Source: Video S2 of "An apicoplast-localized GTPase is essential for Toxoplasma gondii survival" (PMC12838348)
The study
The authors made a T. gondii line in which the TgBipA gene can be excised by rapamycin-induced DiCre recombinase. TgBipA is located in the lumen of the apicoplast, a four-membraned non-photosynthetic plastid. They test what the protein does in the parasite.

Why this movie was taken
It is live imaging of knockout parasites (ΔTgBipA), 72 h after rapamycin treatment, growing inside human foreskin fibroblasts; a companion movie shows untreated controls. APT1-emFP (green) marks the apicoplast membrane; FNR-RFP, transiently expressed (apparently shown in magenta, overlap whitish), marks the apicoplast lumen. Single panel, single Z-slice, about 3.3 frames per second for 30 s (100 frames); clock at top right in minutes and seconds. A white box outlines a region of interest. The scale bar at the bottom has no stated length. Parasite outlines are not marked.

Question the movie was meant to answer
How are the membrane and lumen markers arranged, and how do they behave over half a minute, in parasites at this time after TgBipA deletion?

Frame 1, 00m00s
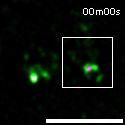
The apicoplast, a relict algal plastid, is normally present once per *Toxoplasma* cell, where it makes isoprenoid precursors and fatty acids. Most of its proteins are nuclear-encoded: FNR enters through the ER and crosses four membranes to the lumen, while APT1, a phosphate/carbon transporter, sits in the bounding membranes and, in other work, also in vesicles that probably carry cargo to the organelle. Bacterial BipA is a ribosome-associated GTPase, so TgBipA may support translation inside the plastid. The experiment asks whether membrane and lumen stay organised after several parasite divisions without it.

At this moment lumen protein is still packaged inside APT1 membrane at two sites. In the boxed region, APT1 curves around a compact FNR core, but an adjoining bright APT1 lobe and a separate body nearby have little FNR. Outside the box, FNR fills another intensely APT1-positive body, with a faint FNR patch at its edge and an APT1 patch alongside that lacks it. Dim APT1 puncta and short strands are scattered around both, possibly transport vesicles or fragments of plastid membrane.

APT1 membrane is therefore more widespread than detectable FNR. One optical slice and no cell outlines leave open which structures share a parasite or connect out of plane, and a single frame cannot assign this pattern to TgBipA loss.

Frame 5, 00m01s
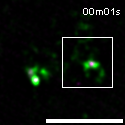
The APT1-bearing membranes are being remodelled and moved within about a second, and the pieces move independently. In the box, the FNR core shifts steadily and ends up between two APT1 lobes rather than cupped by one, so lumen and membrane change their relative arrangement while staying together. The neighbouring FNR-poor body stretches into a dimmer arc reaching toward those lobes; contact or fusion is not resolved.

Outside the box, the large FNR-filled body moves one way while its FNR-poor neighbour moves another, which whole-parasite drift would not produce. The faint FNR edge patch becomes a distinct second site flanked by APT1, either lumen separating from the main body or material tilting into the slice.

In other *Toxoplasma* work, bending, branching and extension of dividing apicoplasts need actin and myosin F, whereas most APT1 vesicles move diffusively and few depend on that motor system [PMC10653800]. Actomyosin is therefore a more likely cause for the reshaping bodies than for the loose puncta. Dim APT1 puncta change too much between frames to track. A very weak FNR spot without visible APT1, present since the first frame, also sits near the box edge, too faint to interpret as escaped lumen protein.

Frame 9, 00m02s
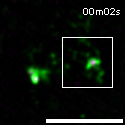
The APT1 membranes keep reshaping around lumen that stays packaged. In the box, the two APT1 lobes first lie nearly in line on either side of the FNR core, then one bends down so the membrane forms a cap over it. The core shifts slightly and elongates but never leaves its envelope. The FNR-poor arc persists beside it, with no clear fusion.

Outside the box, an APT1 bridge appears between the weaker FNR site and the FNR-poor neighbour, passing over the main body, then broadens and dims. The weaker FNR site persists, and APT1 now runs almost continuously around both FNR sites. The pieces I described as moving independently may therefore be parts of one flexible or tubular membrane turning through the slice, though close apposition could look the same.

Contrary to my last note, a few dim puncta can be followed: one just inside the box and another far from both bodies change place little, as tethered or slowly diffusing vesicles or fragments would. The weak isolated FNR spot persists in one place while varying in brightness.

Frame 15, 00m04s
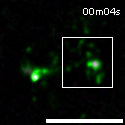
The lumen stays concentrated in two main compartments while the membrane around it is redistributed. In the box, the APT1 cap closes into a rounder rim around the FNR core, leaving an FNR-poor lobe on one side. The core shifts toward the opposite end over about a second, so either lumen and membrane slide relative to each other or a bent organelle rotates through the slice. The FNR-poor arc stays separate.

Outside the box, the weaker FNR site moves away from the main body, spreading and dimming with only faint APT1 around it. That weakens my suggestion of one membrane enclosing both FNR sites; pinching apart or tilting out of focus would look alike. Meanwhile APT1 condenses into a hooked arm joining the FNR-filled body to its FNR-poor neighbour, which favours a tubular connection there.

Dim APT1 briefly lines up in a curved chain above the boxed core, then reads as separate puncta, possibly vesicles along a shared track or a thin tubule. One punctum beside the core persists throughout, probably tethered.

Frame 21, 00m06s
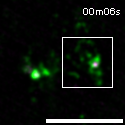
The FNR lumen stays compact while the APT1 membrane around it is rearranged again. In the box, the side lobe merges into the APT1 mass and the core sits at that mass's far edge. About half a second later the core blurs and elongates, then reappears compact at the opposite end, beneath an APT1 projection. A rotating or tilting organelle explains this reversal more simply than FNR flowing through it.

The FNR-poor arc, which I called separate, is now linked to the core by a beaded APT1 trail, though continuity is unproven. Dim APT1 also forms a recurring arch across the top of the box, and a punctum across from the core gives way to a short curved strand. Some "puncta" are therefore probably parts of thin tubules, perhaps ER or plastid extensions, or vesicles lined up together.

Outside the box, the hooked APT1 arm thins to a dim gap, weakening my case for a stable tube, and the weaker FNR site remains beside the main body.

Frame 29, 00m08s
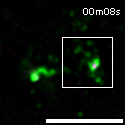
The FNR-filled body outside the box now carries a long, bent APT1 extension. Its FNR-poor neighbour first puts up a short spike and a faint tail, then beads bridge the gap, and for about the last second an apparently continuous wavy strand runs from the body toward the box. This revives the tubular connection I had doubted; the gap was probably a stretch out of focus, although aligned vesicles could look similar. FNR is not detectable along it, so it may be drawn from outer membranes alone, or be too thin to hold visible lumen. FNR also dims by about a quarter in the body and its side site together, while the boxed core does not dim, so tilt or focus explains this better than bleaching.

In the box, the FNR core stays wrapped in APT1, while the FNR-poor arc gives way to separate puncta and the upper arch to patches, through either breakage or tilting. One punctum beyond the outside body stays put for more than a second, then runs outward for about the last second. That is a burst of movement, either brief directed transport or chance diffusion. The distant punctum shifts much less and in another direction.

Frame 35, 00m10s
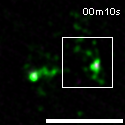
The APT1 extension outside the box is holding together: it stays attached to the FNR-filled body for most of the interval, bending as one wavy strand, before dimming and becoming beaded at the end. Persistence over many successive frames favours a flexible membrane tubule over a chance line of vesicles, and the late beading could be constriction or partial loss of focus. It still has no detectable FNR. FNR in the body brightens again, so its earlier dimming was mainly tilt or focus rather than bleaching.

In the box, the FNR core stays compact while APT1 regroups around it, from a broad envelope to separate lobes. Below it, faint APT1 traces a loop, then a short downward projection and a beaded trail reach the lower punctum, so that punctum may be the tip of an extension rather than a free vesicle.

The weak FNR spot without visible APT1 recurs at the same place, making pure noise less likely, but its identity remains unknown. The creeping punctum continues slowly outward.

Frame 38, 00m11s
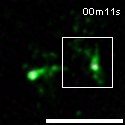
Both apicoplast bodies now show the same layout: a compact FNR lumen at one rounded end, with an FNR-poor APT1 extension tapering from it. In the box, the side lobe is drawn in within about half a second, and APT1 lengthens upward into a fine point reaching toward where a separate punctum had been. Faint strands also join the core's envelope to the neighbouring APT1 patch, forming a fork. This favours branching membrane tubules over free vesicles, though a tilting organelle could contribute.

Outside the box, the wavy strand is continuous at first, then resolves into a short stub on the body and a separate beaded, hooked piece. That is either breakage or the middle leaving the slice; the bead I suspected of constriction fits both. FNR stays in the body and its side patch is no longer distinct.

The body, boxed core, outward-moving punctum and distant punctum all shift slightly the same way. This shared drift is much smaller than the punctum's run at 7–8 s and partly opposes it, so drift does not account for that run.

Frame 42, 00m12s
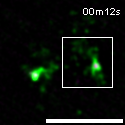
The APT1 extensions remain flexible, branched and linked to their lumen-bearing bodies. Outside the box, the stub narrows to a neck, leaving a bright bead barely joined to the body. Within about half a second it thickens into a bent arm that forks, one faint prong rejoining the hooked piece and another pointing away. The gap I described was therefore probably a thin or out-of-focus stretch, not breakage. APT1 also briefly reaches the punctum on the opposite flank, where a faint FNR side patch reappears, so that lumen was probably hidden by tilt rather than lost.

In the box, APT1 now extends from both sides of the FNR core, upward into a fork and downward into short legs. This corrects my layout of lumen at one rounded end: the core can sit at a junction. FNR remains undetected in the arms, as expected if they are mainly outer membrane or very thin.

The punctum that ran outward at 7–8 s now stays near where it stopped, dim and changing shape, so its directed run was brief. A brighter punctum closer to the body stretches, then recompacts.

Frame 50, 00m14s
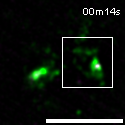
The outside apicoplast body is gathering APT1 membrane into its arm while its second lumen site changes sides. The weak FNR patch, on one flank at the start, fades against the body at about 13 s and re-emerges on the opposite side as a faint tail. A bent plastid swinging round would do this, as would one pool leaving the slice while another enters. Over about the last second the arm shortens and thickens into a bright, FNR-poor bulb at its far end, while FNR in the body becomes fainter and more elongated. Membrane may be drawn back along the arm, or the arm may be tilting into the slice. The prongs beyond it briefly outline a triangular loop, then resolve into a bead and short strand, so the branches rearrange within fractions of a second. Below the body, APT1 forms short legs where a separate punctum had been, which may therefore have been an extension's tip.

In the box, the FNR core stays compact, again off to one side of an APT1 lobe. The upper fork fades into a separate row of patches, and the lower legs blur into a dim skirt. The core's junction-like position was therefore transient. The weak isolated FNR spot recurs, and the distant punctum barely moves.

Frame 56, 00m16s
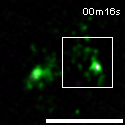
The outside apicoplast body takes its APT1 bulb back in, then membrane appears to spread out again. Over about a second the bulb shortens into the FNR-filled body, as expected if the arm were retracting. As it does, beads beyond it join briefly into a wavy strand rooted on the body, and by the end a broad, dim APT1 fan replaces the bulb. The fan may be several fine branches too close or too fast to resolve, or an arm tilted out of focus. FNR stays in the body, with a faint patch on the opposite flank beside short APT1 legs.

In the box, the FNR core barely moves while APT1 draws into a point that reaches the upper patches. A thin diagonal strand stays nearly continuous for about a second, looping toward the membrane below the core, then breaks into beads. This again favours tubules that look like puncta when thinned or out of plane, though aligned vesicles remain possible. The lower punctum becomes a short strand, while the distant one shifts only slightly.

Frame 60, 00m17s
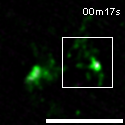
The outside apicoplast body lengthens until one APT1-bearing outline spans both its FNR sites. Over about a second, FNR in the main body stretches from a central spot into a band along one side, while the faint patch on the opposite flank brightens and gains overlapping APT1. This revives the single enclosing membrane I doubted at 4 s: the flank site is probably the other end of a bent plastid turning into the slice, though lumen shifting within it would look similar. The separate puncta below join the body as short legs, then fade to a dim skirt, again more like extension tips than free vesicles.

The fan first narrows to one rising arm, then splits into a bead or short rod near the body and a separate upper strand. It therefore probably held at least two fine branches.

In the box, FNR stays compact inside APT1, whose upward point shortens while the beads beyond it rearrange. The lower strand persists, and the distant punctum barely moves.

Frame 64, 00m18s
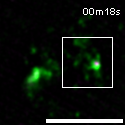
The outside plastid body re-forms a side arm, so the short rod that seemed separate at 17 s was probably part of it. Over about a second the rod lines up with the body's upper end, joins it as a nearly straight APT1 strand, then thickens toward its tip. FNR remains undetected in the arm, consistent with a thin or outer-membrane tubule. In the body, FNR spreads into a longer, more even band reaching into the flank, with its total almost unchanged, while APT1 tapers continuously over it. Lumen is therefore neither lost nor mostly tilted out of the slice; one plastid lengthening or unbending in plane fits best.

In the box, APT1's upward projection lengthens, then thins, and the compact FNR core ends at the upper edge of its envelope, with less APT1 overlap. Rotation, or a small delay between channels, could explain this without lumen escaping. The lower strand briefly nears the envelope, then fades into a dim skirt. Beyond the outside body, a faint strand gives way to a punctum that persists, possibly a tubule turning end-on or shortening.

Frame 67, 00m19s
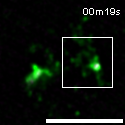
The outside plastid body pushes out a second APT1 projection while its lumen stays put, so it becomes a junction of membrane branches. Over about a second its upper end lengthens into a bright, FNR-poor horn, as FNR remains at the branch point and a weaker FNR site sits at the opposite flank. The side arm loses its thickened tip, straightens, then bends downward, rooted on the body throughout. That fits a flexible tubule, with membrane perhaps redistributing between branches, although the horn could partly be an arm tilting into the slice. A bead beyond the arm shifts toward the box, possibly a loose vesicle or the tip of a thin branch.

In the box, FNR again overlaps its APT1 envelope, which supports rotation or channel delay rather than lumen escape at 18 s. APT1's upper projection shortens to a stub while a faint strand lengthens below the core. The punctum beyond the outside body dims and spreads, consistent with a tubule or vesicle leaving focus; the distant one stays nearly still.

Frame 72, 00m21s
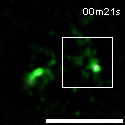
The outside plastid body takes its horn back in, so that projection was a brief deformation, not a lasting branch. Over about a second the horn shortens and rounds, leaving a smooth APT1-rich head that stays continuous with the dimmer, FNR-containing flank. This fits membrane tension pulling a short protrusion back, or the horn tilting out of the slice, and supports one elongated plastid spanning both FNR sites.

The side arm first straightens and brightens at its tip, then quickly gives way to a dim, forked APT1 skirt curving downward. It has probably splayed into fine branches or left focus; detachment is not shown. Beyond it, scattered beads repeatedly line up into faint arcs, ending as a curved chain with a brighter rod near the body. A thin tubule moving through the slice would do this, though aligned vesicles remain possible.

In the box, FNR stays compact against its APT1 cap, while the strand below breaks into patches. The distant punctum stays put.

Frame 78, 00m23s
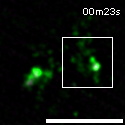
The boxed apicoplast body draws its APT1 membrane into two opposed projections while its lumen stays in place. APT1 first points sideways toward the faint neighbouring patches. Over about a second that point withdraws, a bead condenses on the upper side of the FNR core, and a short tail lengthens below it. The core sits between membrane branches again, as at 12 s, so that layout recurs. Tension redistributing membrane between tubules could do this, as could an organelle rotating in the slice.

In the outside body, the APT1-rich head rounds while FNR stays visible there and at the flank, still joined by APT1. Its skirt gathers into a stubby arm, which favours splayed or defocused branches over detachment. The rod beyond shrinks to a bead that shifts toward the box, then dims, so it may be a loose vesicle or a tubule tip.

An APT1 punctum that lay on the box's lower edge moves onto the weak FNR spot, which has kept nearly the same place since the start. The two could form a small membrane-bound lumen fragment, but their late meeting also fits a vesicle passing over an unrelated spot.

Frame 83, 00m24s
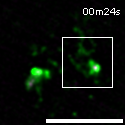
The dim APT1 around the boxed apicoplast body resolves into a connected network of fine membrane. Over about a second, hazy patches sharpen into a thin arc that curves from the far side of the box to just below the FNR core, and a branched upper strand forms a loop and runs out beyond the box. The arc persists and lengthens over the last few frames, favouring thin tubules settling into the slice, perhaps plastid extensions or ER, over randomly placed vesicles, though aligned vesicles remain possible. The upper bead and lower tail shorten into stubby lobes around a compact core, so the opposed projections at 23 s were transient.

In the outside body, the arm condenses into a bright FNR-poor bulb beside the head, which stretches toward it. APT1 linking the head to the FNR-containing flank dims, weakening but not excluding the single-plastid reading. A beaded strand lengthens below. The weak FNR spot near the box's lower edge loses its clear APT1 overlap, so I cannot support calling it a membrane-bound fragment.

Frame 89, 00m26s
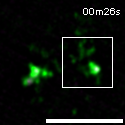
The outside plastid body draws its bulb out into a tapering APT1 arm and pushes up a short horn from its head, so membrane is still being redistributed between branches. The bulb first rounds up, then over about half a second lengthens away from the head and resolves into two beads of unequal size. A tubule pinching or pearling would do this, as would a vesicle budding, but the outer bead is not shown to detach. The horn appears where one formed at 19 s, so that part of the membrane may be pulled repeatedly.

FNR and APT1 briefly form a nearly continuous band from head to flank, which strengthens the single-plastid reading I weakened at 24 s.

In the box, FNR stays compact at one side of its APT1 cap as the lower lobe is absorbed and a thin tail appears below. The arc I thought was settling into the slice breaks into patches, while the upper branches persist, so its continuity was short-lived. The distant punctum stays put.

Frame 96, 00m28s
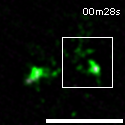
The outside plastid body pulls its horn back in while its side arm extends toward the box. The horn sharpens, then disappears within about half a second, leaving a blunt APT1-rich head, as at 21 s; repeated brief pulling followed by recoil could explain this. Meanwhile the arm's two beads become one tapering wedge, which then dims near the body as a bead farther out trails a fine strand. Beads that rejoin this readily suggest reversible pearling of a tubule rather than completed budding, though the outermost bead is now linked only by haze and could be detaching. FNR stays in the head and spans to the flank, where its APT1 cover fades, probably through tilt.

In the box, the APT1 arc that I called short-lived at 26 s reappears, curving from the upper branches to the core's envelope for several frames before breaking into patches. Its return along a similar path favours a persistent thin tubule that drifts through focus. FNR remains compact, between an upper APT1 projection and a thin lower tail.

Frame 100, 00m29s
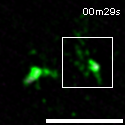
The outside plastid body reels its outer bead back into a continuous arm, so the possible detachment I raised at 28 s did not happen. The bead moves inward and sits beside a second bead for about half a second, then both merge into a bent APT1 strand rooted on the head, which again favours reversible pearling of a tubule over budding. APT1 also returns around the flank FNR, supporting tilt as the cause of its earlier fading and one elongated plastid spanning both sites.

In the box, APT1's side lobe disappears as the lower tail lengthens, perhaps membrane shifting between branches, while FNR stays compact. The upper strand sharpens from haze into a hook, then breaks into beaded rows. The distant punctum stays put over this last second.

Over the 30 s, FNR remained largely confined to the plastid bodies while APT1 membrane remodelled continually around and beyond them. In the untreated companion movie APT1 stays almost wholly on two compact, FNR-filled bodies, so the scattered FNR-poor membrane fits an effect of TgBipA loss. One field per condition, with division stage unmarked, cannot establish it.

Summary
The apicoplast encloses its lumen in four membranes. Here FNR reports imported lumen protein and APT1 reports plastid membrane, plus vesicles in other work. At 0 s, two APT1-bearing bodies held compact FNR, with dimmer APT1 scattered around them. For 30 s FNR stayed largely in these bodies while APT1 membrane remodelled within a second or less. The outside body extended a wavy, FNR-poor strand (8–10 s), swapped its weak FNR patch from one flank to the other (12–14 s), drew its arm into a bulb and then a fan (14–16 s), and lengthened across two FNR sites (17–21 s). It raised and lost a horn twice (19–21 s, 26–28 s), then reabsorbed a bead into its arm (29 s). The boxed FNR core stayed compact as APT1 caps, points and tails came and went. FNR in the box faded steadily by over a quarter, as bleaching would do. In the outside body it fell by about 40% by 15 s, then recovered to about four-fifths of its start, so material also moved through the single slice.

In other work, dividing apicoplasts extend, retract and branch using actin and myosin F, whereas interphase ones stay round and static [PMC10653800]. The reshaping here may therefore reflect division stage, TgBipA loss, or both.

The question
The movie answers largely for arrangement. FNR is concentrated in compact sites inside or against APT1 membrane, while APT1 also forms FNR-poor lobes, strands and puncta (0, 8, 16 s). About half of the displayed APT1 signal lies away from FNR, against about a twentieth in the untreated movie, where two compact bodies mostly rotate and change length slightly, with only very faint puncta and one short-lived point. At 96 h several bright FNR bodies lack APT1, so the 72 h parasites, with membrane dispersed but lumen still packaged, may show an earlier stage of the two markers separating. The weak FNR spot here keeps nearly the same place from the start, mostly without clear APT1; it is too faint to prove escaped or mistargeted lumen protein.

These are single fields with separate display scaling, so faint APT1 could be under-shown in the control. Without parasite outlines, depth or division stage, I cannot assign plastids to cells, separate vesicles from tubules throughout, or prove that TgBipA loss caused the pattern.

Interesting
1. *FNR-poor APT1 arms bead and rejoin (8–12, 26–29 s).* FNR along the arms is near background, although equally dim APT1 at the body's flank carries clear FNR, so the arms truly hold little lumen. They may be outer-membrane tubules that pearl reversibly. The APT1 compartment that carries membrane but little lumen protein, seen as vesicles and tubules in other parasites and persisting after plastid loss [PMC4219833], is an alternative. Moderately sure that lumen is depleted, less sure of identity. Test with fast volumetric super-resolution, inner-membrane and ER markers, and photobleaching for continuity, in control and knockout parasites.

2. *The outside body's weaker FNR site crosses from one flank to the other at about 13 s, then lengthens with APT1 along the body by 21 s.* One bent plastid may swing around, or one lumen pool may leave the slice as another enters. Low to moderate confidence, since the site nearly vanished during the crossing. Test with 3D imaging and FNR photoactivation, adding a centrosome marker to check for plastid division.

3. *Two APT1 puncta move differently while the arms reshape.* The distant one wanders slowly, ending about a seventh of the scale bar from its start; its net displacement is under a fifth of its summed path, as for mostly diffusive APT1 vesicles in other work [PMC10653800]. The one below the outside body stays put, then runs about a tenth of the bar in under two seconds (7–9 s). Shared drift cannot explain both. Low confidence in their identity. Test by tracking every frame with parasite outlines, and after actin disruption or myosin F depletion.

